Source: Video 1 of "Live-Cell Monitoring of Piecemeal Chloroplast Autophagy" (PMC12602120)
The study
The authors describe how to prepare mature Arabidopsis thaliana leaves and film their chloroplasts by confocal microscopy, using plants that carry fluorescent markers for chloroplast parts and for autophagy membranes. Leaves are starved of sugar by keeping them in the dark, which activates autophagy.

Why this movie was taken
It is the example time-lapse for the two-colour line. The second rosette leaf of a 21-day-old plant was kept in the dark for 7 h from dawn, then a piece of it was imaged live. Magenta is RBCS2B-mRFP, a marker of the chloroplast stroma (the soluble interior); green is EGFP-ATG8a, a marker of the isolation membrane (the forming autophagosome membrane). Filming is set up by finding a green-labelled isolation membrane associated with a chloroplast and zooming in on it. There is one merged panel, with no separate channels. Images were taken every 2 s for 160 s, with the elapsed time printed on the frames; playback is 10 frames/s. Scale bar 5 µm.

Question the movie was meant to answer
How do the shape of the chloroplast and the green-labelled membrane associated with it change, if at all, over time, and how do they relate in space and timing?

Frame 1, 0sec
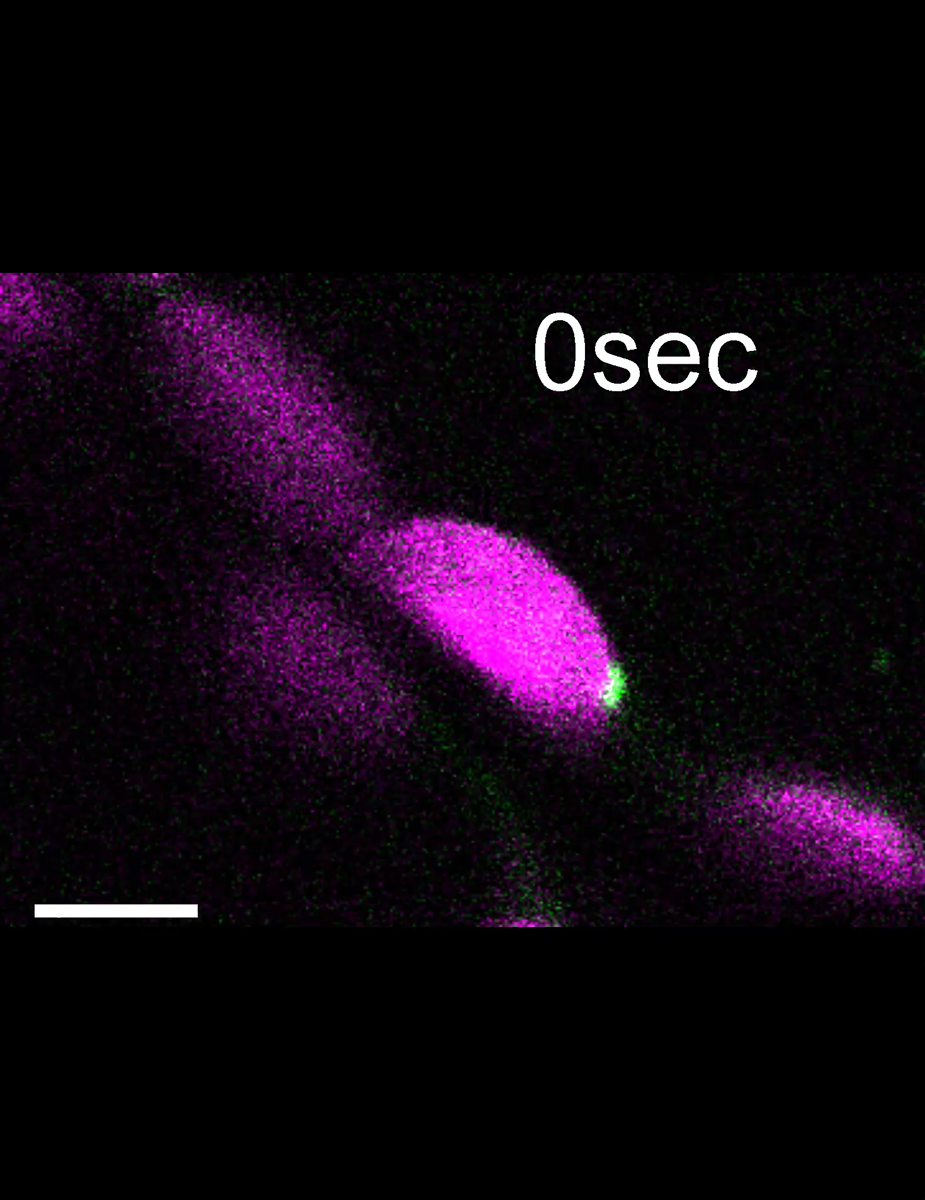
This is a leaf cell, probably mesophyll, whose chloroplasts line the thin cytoplasm between plasma membrane and vacuole. Their stroma, marked here by RBCS2B-mRFP, holds Rubisco, a large store of leaf nitrogen and carbon. After 7 h of darkness sugar is scarce, and such starvation is known to activate autophagy. ATG8 becomes lipid-anchored to a growing isolation membrane, which closes around its cargo and delivers it to the vacuole for breakdown. Other work shows that chloroplasts can be consumed piecemeal this way, with small stroma-filled pieces released as Rubisco-containing bodies while the parent organelle survives. The movie asks how the membrane and the chloroplast's shape change together.

At 0 s, the central chloroplast is still a smooth, roughly 8 µm lens filled with stromal marker, with no obvious bud or constriction. EGFP-ATG8a is concentrated in one patch about 1–1.5 µm long, pressed against one tip of the chloroplast, so an isolation membrane has apparently already assembled at a single site rather than around the whole organelle. Neighbouring chloroplasts, dimmer probably because they lie partly out of focus, show no comparable patch. Contact alone does not show that stroma is being captured; a bud forming beneath the patch would support that.

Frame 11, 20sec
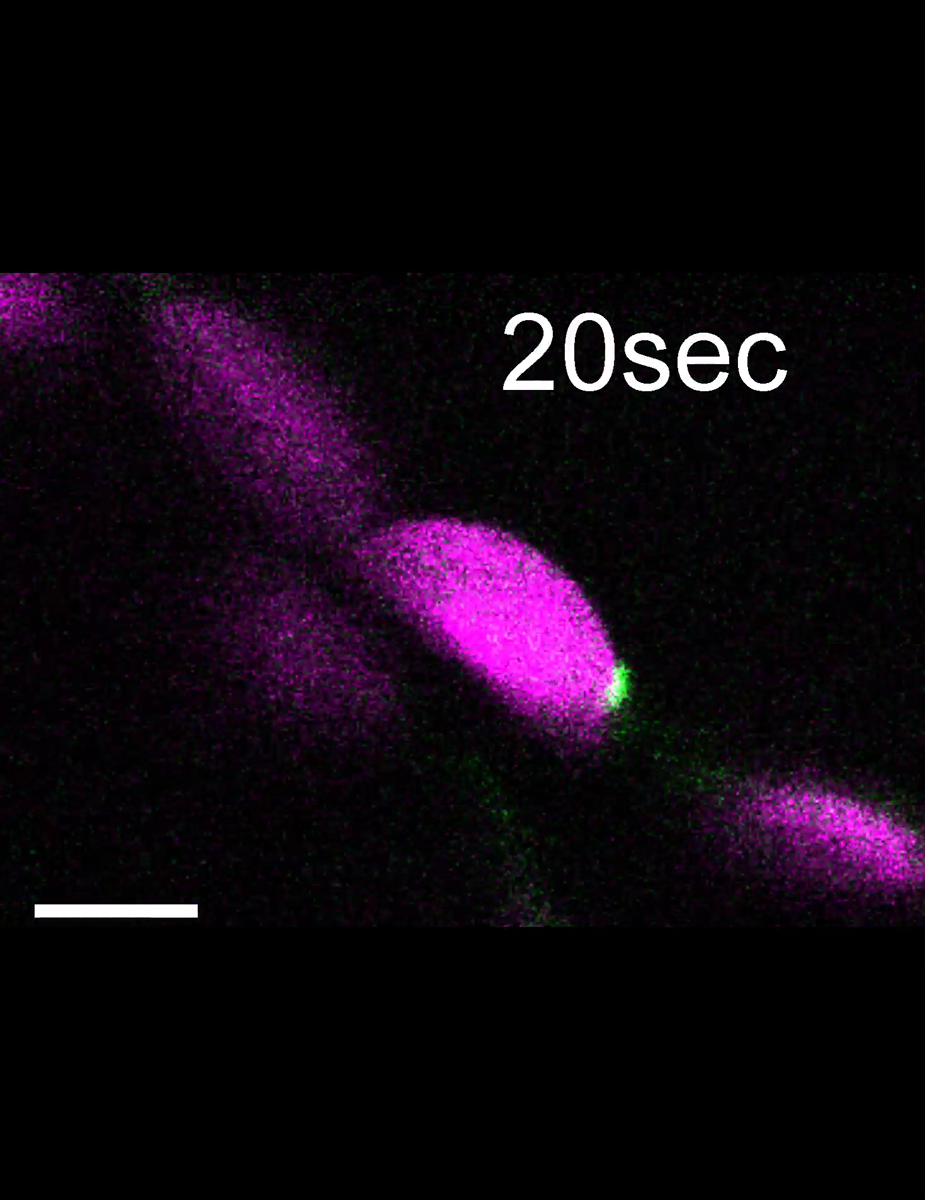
The isolation membrane stays docked at the same spot near the chloroplast tip for the full 20 s, with no sign yet that it is enclosing stroma. The EGFP-ATG8a patch keeps its length of about 1.5 µm and moves with the chloroplast edge through small shifts. That persistence argues against a chance encounter with a structure drifting through the cytoplasm and suggests that the membrane is tethered to the envelope, though the movie cannot show what holds it.

The RBCS2B-mRFP-filled stroma still ends in a smooth contour under the patch, without a neck or separate bud. The membrane's outer face keeps the same distance from the neighbouring flank, so its small shifts belong to the whole organelle and are not a protrusion. Faint EGFP-ATG8a haze between chloroplasts is probably unlipidated protein in thin cytoplasm. So membrane attachment precedes any visible chloroplast deformation here.

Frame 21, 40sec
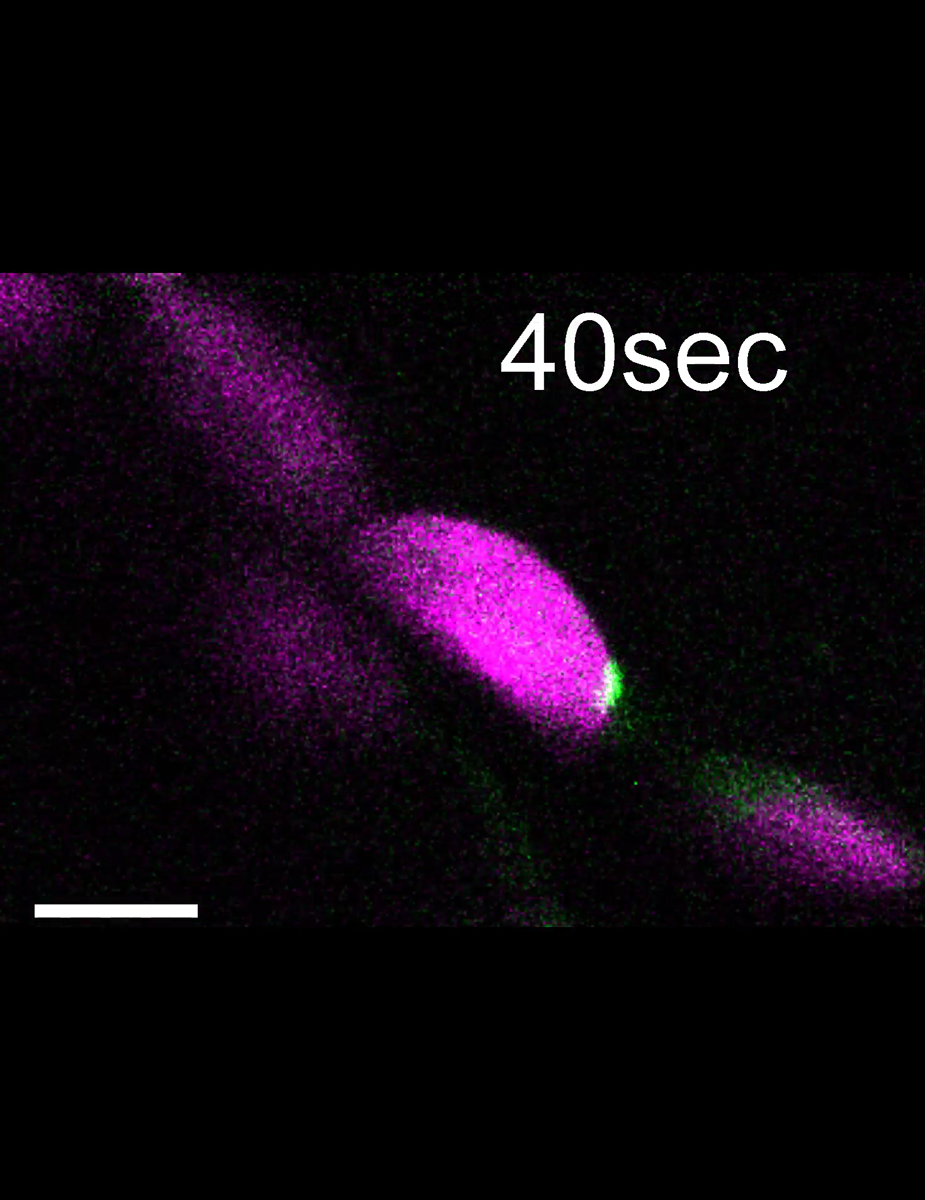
The isolation membrane is still docked at the chloroplast tip after 40 s, and budding has not visibly begun. The EGFP-ATG8a patch lies along the edge as a thin crescent about 1.6 µm long. It has lengthened by only about 0.1 µm since the start, which could be slow growth or a slight change of focus, so little membrane can have been added along the edge in this plane. RBCS2B-mRFP still fills the tip to a smooth edge, with no neck, and the patch projects no farther than at 0 s. Its inner side overlaps the stromal signal, but blur between two closely apposed structures could explain that, so it does not show enclosure.

From about 30 s, diffuse EGFP-ATG8a spreads beside the neighbouring chloroplast past the docked tip, while that chloroplast's stromal signal dims. Cytoplasm has probably flowed or shifted into the focal plane there as the organelle moved partly out of it. The haze forms no discrete patch, so it is not evidence of a second isolation membrane.

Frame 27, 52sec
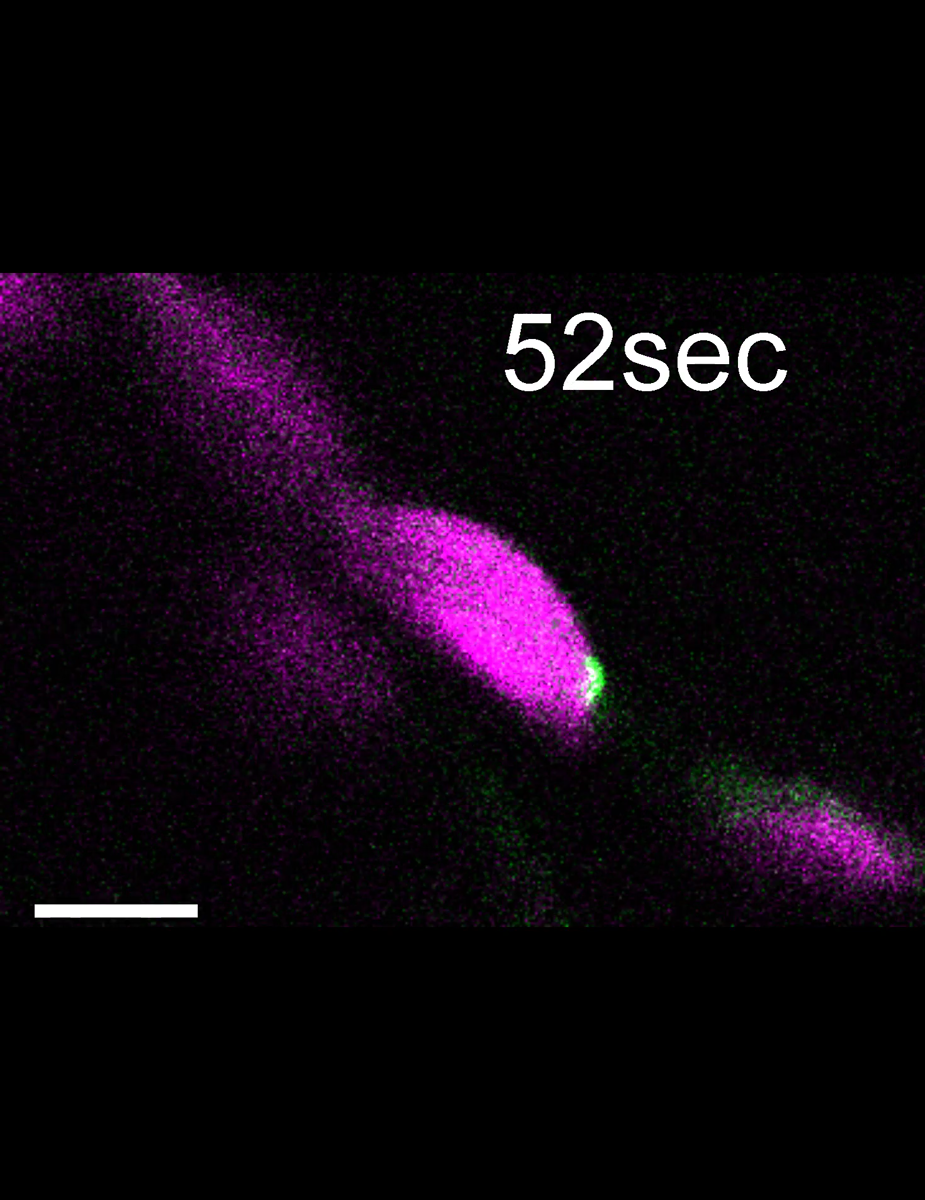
The isolation membrane stays attached as its chloroplast moves, which strengthens the case for a physical tether. Mostly between about 44 and 52 s, the chloroplast's docked tip shifts roughly 0.6 µm toward the neighbour at its opposite end, and the EGFP-ATG8a patch travels with it without lagging or sliding along the envelope. The organelle was probably nudged by cytoplasmic movement or slight tissue drift; nothing here shows that autophagy drives it.

The patch remains about 1.5 µm long. By 52 s it looks slightly more bowed outward, with RBCS2B-mRFP overlapping its inner face. This could be the start of a stromal bulge under the membrane, but the change is near the resolution limit and there is no neck, so I would not yet call it budding.

The chloroplast's opposite end dims and blurs into its neighbour, probably because the organelle is tilting out of focus rather than losing stroma or fusing.

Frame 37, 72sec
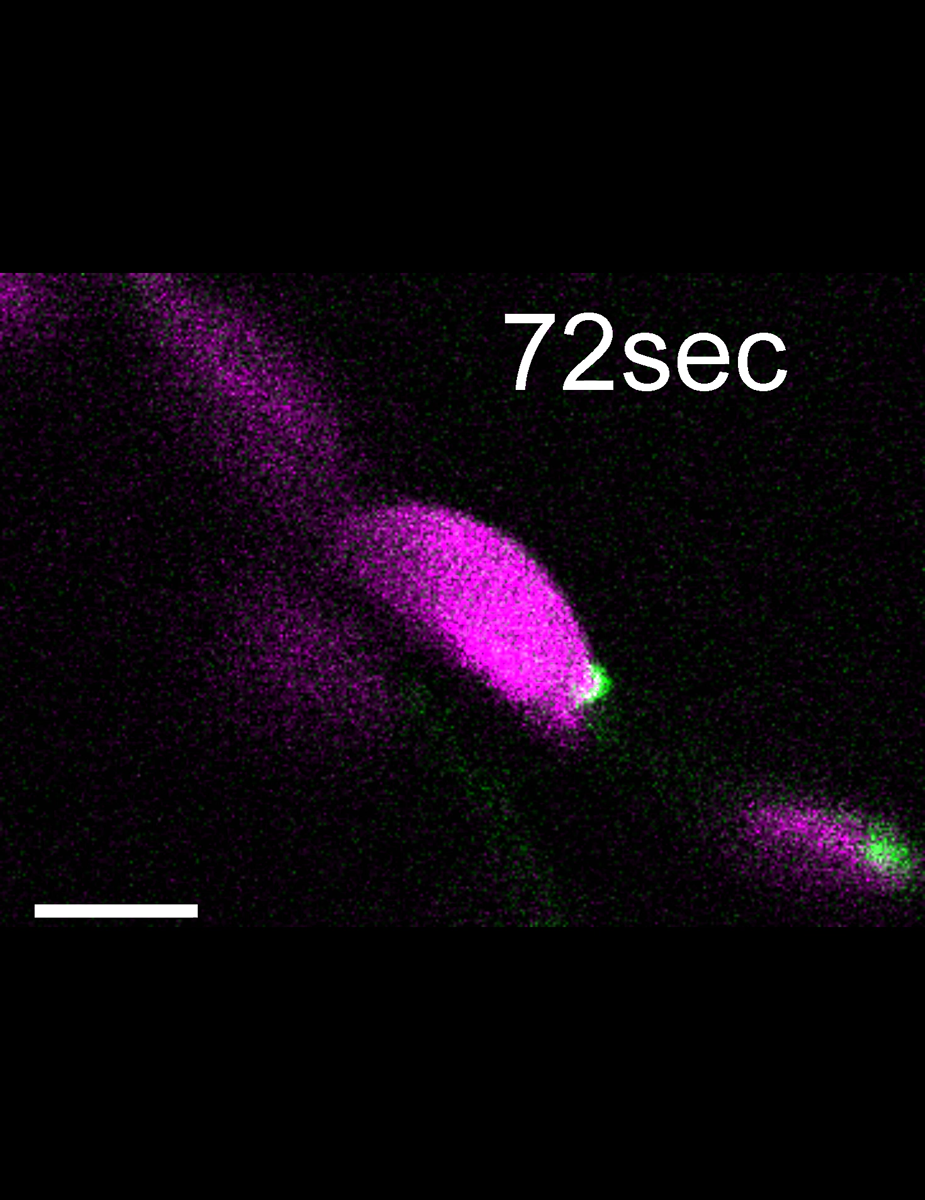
The isolation membrane has probably begun to curve around a small stromal bulge. From about 62 s, the docked EGFP-ATG8a crescent changes into a shorter, thicker cap, and by 72 s it projects from the chloroplast edge as a small dome. RBCS2B-mRFP overlaps the cap's inner part, as expected if stroma is pushing into a cup. A membrane tilting in the focal plane could look similar, and there is still no neck. The rest of the chloroplast keeps its lens shape, so any deformation is local to the membrane.

A second EGFP-ATG8a body sharpens beside the neighbouring chloroplast by 62 s and travels about 2.5–3 µm along it by 72 s. It is probably an autophagic structure carried by cytoplasmic flow; unlike the docked membrane, it is not held at one site. My earlier reading of that haze as only diffuse protein now looks incomplete, since it may have included this body out of focus.

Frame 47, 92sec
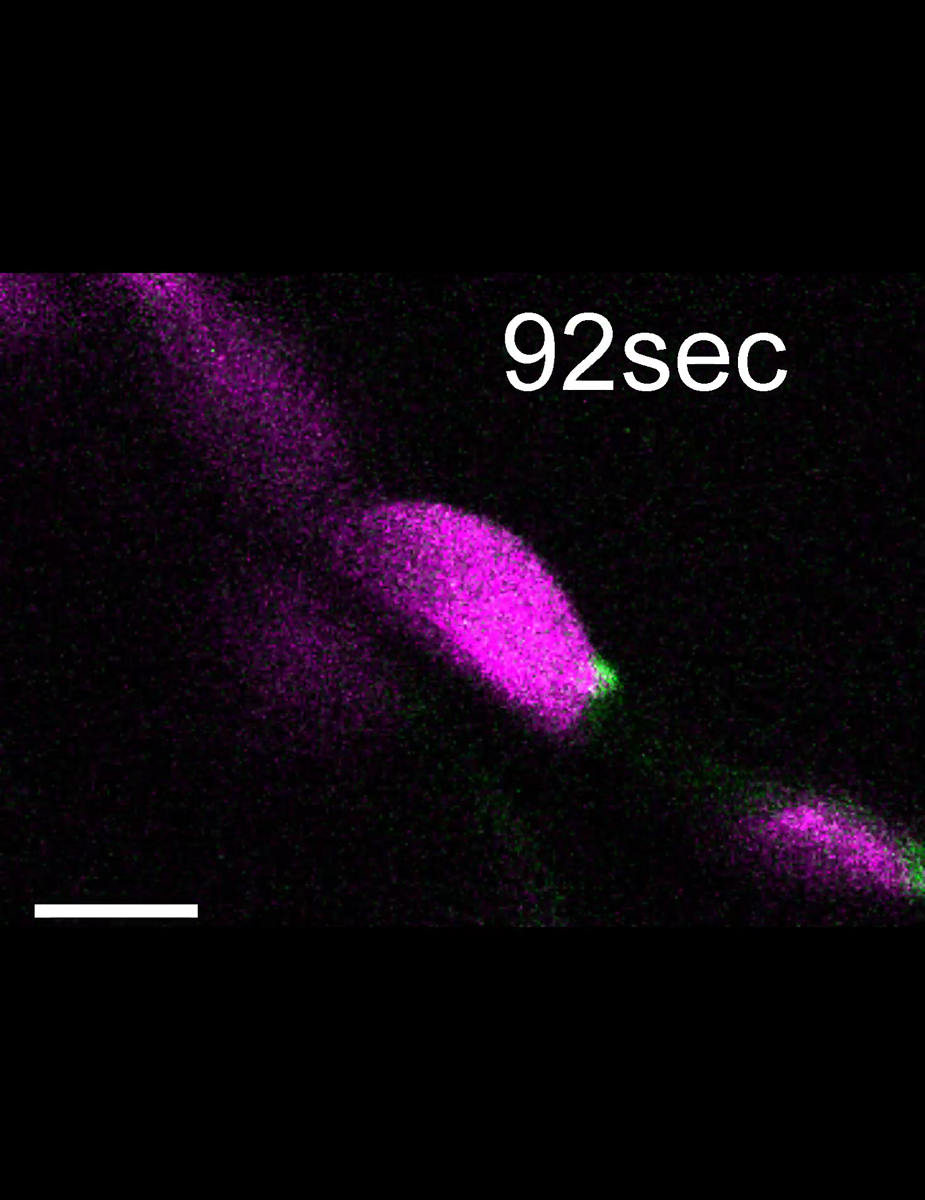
The isolation membrane keeps its curved shape and moves slightly outward as a small stromal bud grows beneath it. The outer face of the EGFP-ATG8a cap advances about 0.2 µm by 92 s, while the chloroplast flank beside it moves only about 0.05 µm and the opposite end barely moves, so displacement of the whole organelle explains this less well. The RBCS2B-mRFP outline itself becomes a pointed projection under the cap from about 78 s, so the stroma is deforming and a tilted membrane on a smooth edge no longer explains the shape. EGFP-ATG8a lies mainly on the projection's outer face, as expected for a cup over stroma. Rotation of the tip could still exaggerate the projection, and no neck or gap shows that anything has been released. The cap dims by about a third by 92 s, but a focus shift or a change in its tilt could cause that, so it is not evidence of ATG8 loss.

The second EGFP-ATG8a body slows, covering only about 1 µm in 20 s beside the neighbour's far tip before reaching the edge of view. That weakens my free-flow reading: it may be loosely associated with that chloroplast.

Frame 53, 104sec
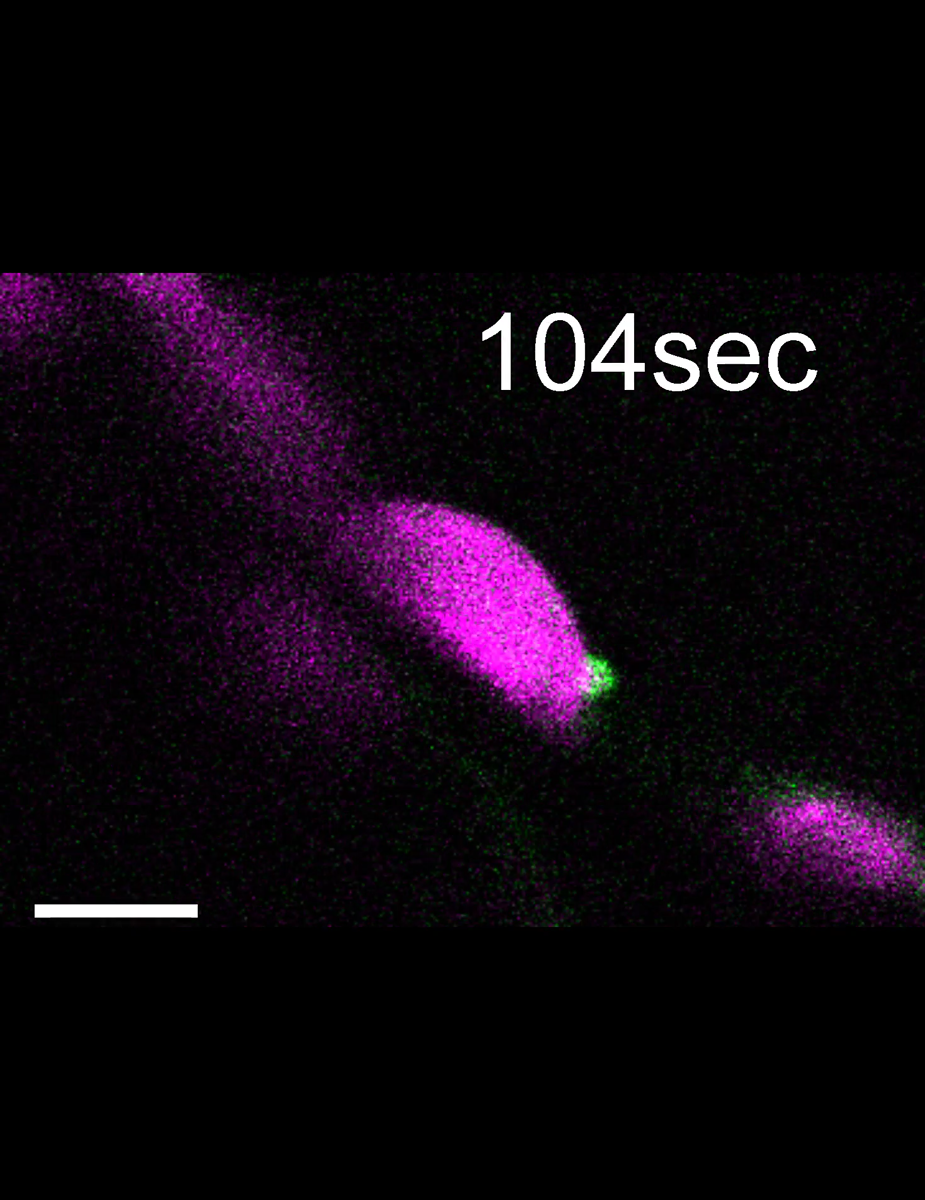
The isolation membrane now looks more like a rounded cup over a small stromal bud, and the bud stands out more clearly from its parent chloroplast. Between about 98 and 104 s, the chloroplast's flank and the EGFP-ATG8a cap draw back together by about 0.2 µm, so the membrane is still carried with the organelle and this movement does not lengthen the bud. The knob, roughly 1 µm across, survives it. RBCS2B-mRFP runs into the cap's inner half as a tapering extension of the chloroplast, so the stroma in the bud is probably continuous with the parent. The side of the bud facing the chloroplast carries much less EGFP-ATG8a than the outer side, as expected for a cup still open toward its source.

The cap regains brightness by 104 s, so the dimming at 92 s was probably focus rather than ATG8 loss. The chloroplast body keeps its lens shape, consistent with piecemeal capture rather than engulfment of the whole organelle. The second EGFP-ATG8a body continues slowly past the neighbour and is essentially out of view by about 102 s, so its fate is unknown.

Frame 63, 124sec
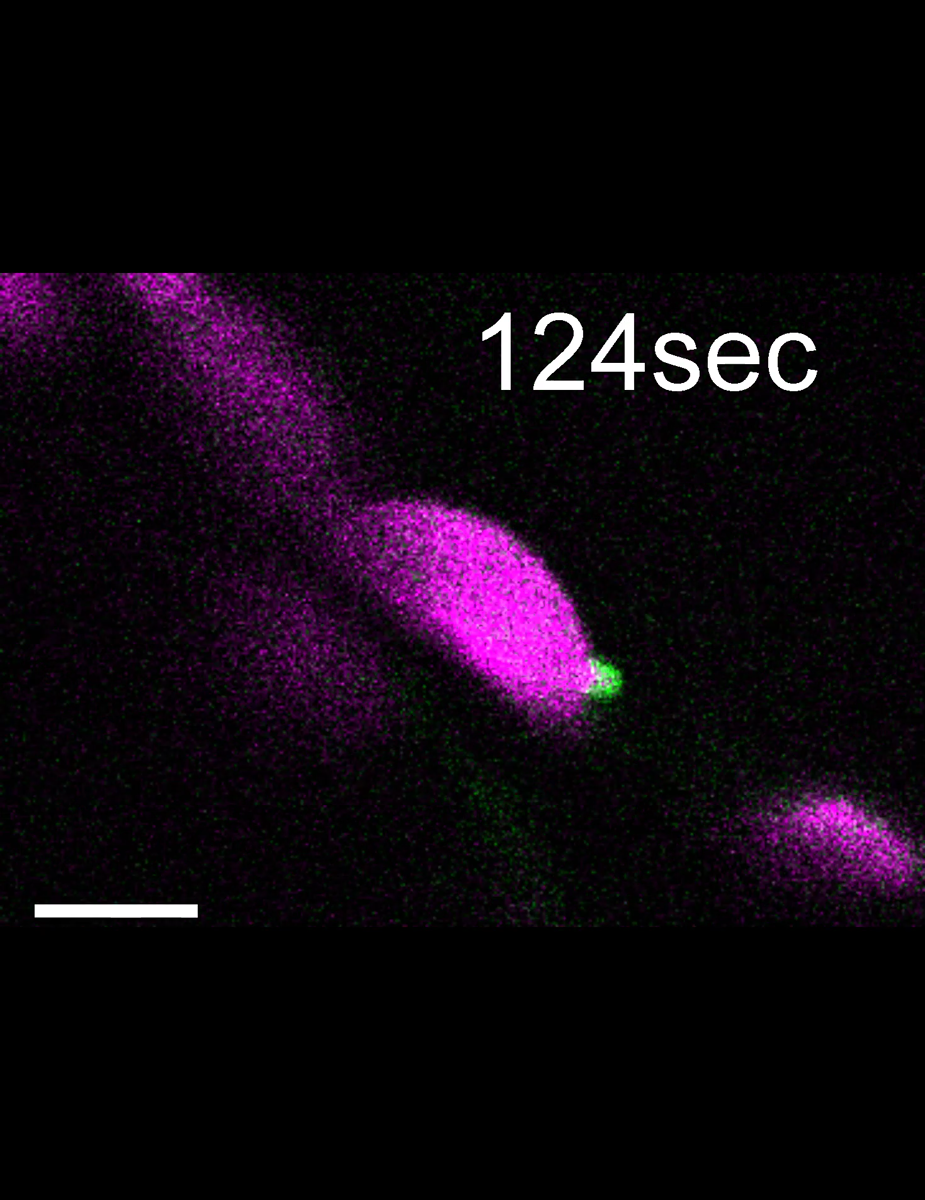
The isolation membrane keeps its cup-like form over the stromal bud, with no sign of release in these 20 s. The EGFP-ATG8a cap moves outward about 0.2 µm, mostly by about 114 s. The adjoining chloroplast flank returns outward by a little over half that amount, so much of this is movement of the organelle with its attached membrane; the remaining 0.1 µm fits a slightly longer bud but is at the measurement limit.

The knob persists through both the retreat and the return of the organelle and fills out to about 1.2 µm, nearly as broad as it is long. That makes a real local deformation more likely than a passing rotation. The RBCS2B-mRFP projection is narrower than at 92 s and tapers into the cap without a break, consistent with stroma continuous with the parent. The cup's mouth still faces the chloroplast, where EGFP-ATG8a is weakest.

Around the neighbouring chloroplast, the EGFP-ATG8a fringe fades, probably as cytoplasm or the departing second body leaves the focal plane.

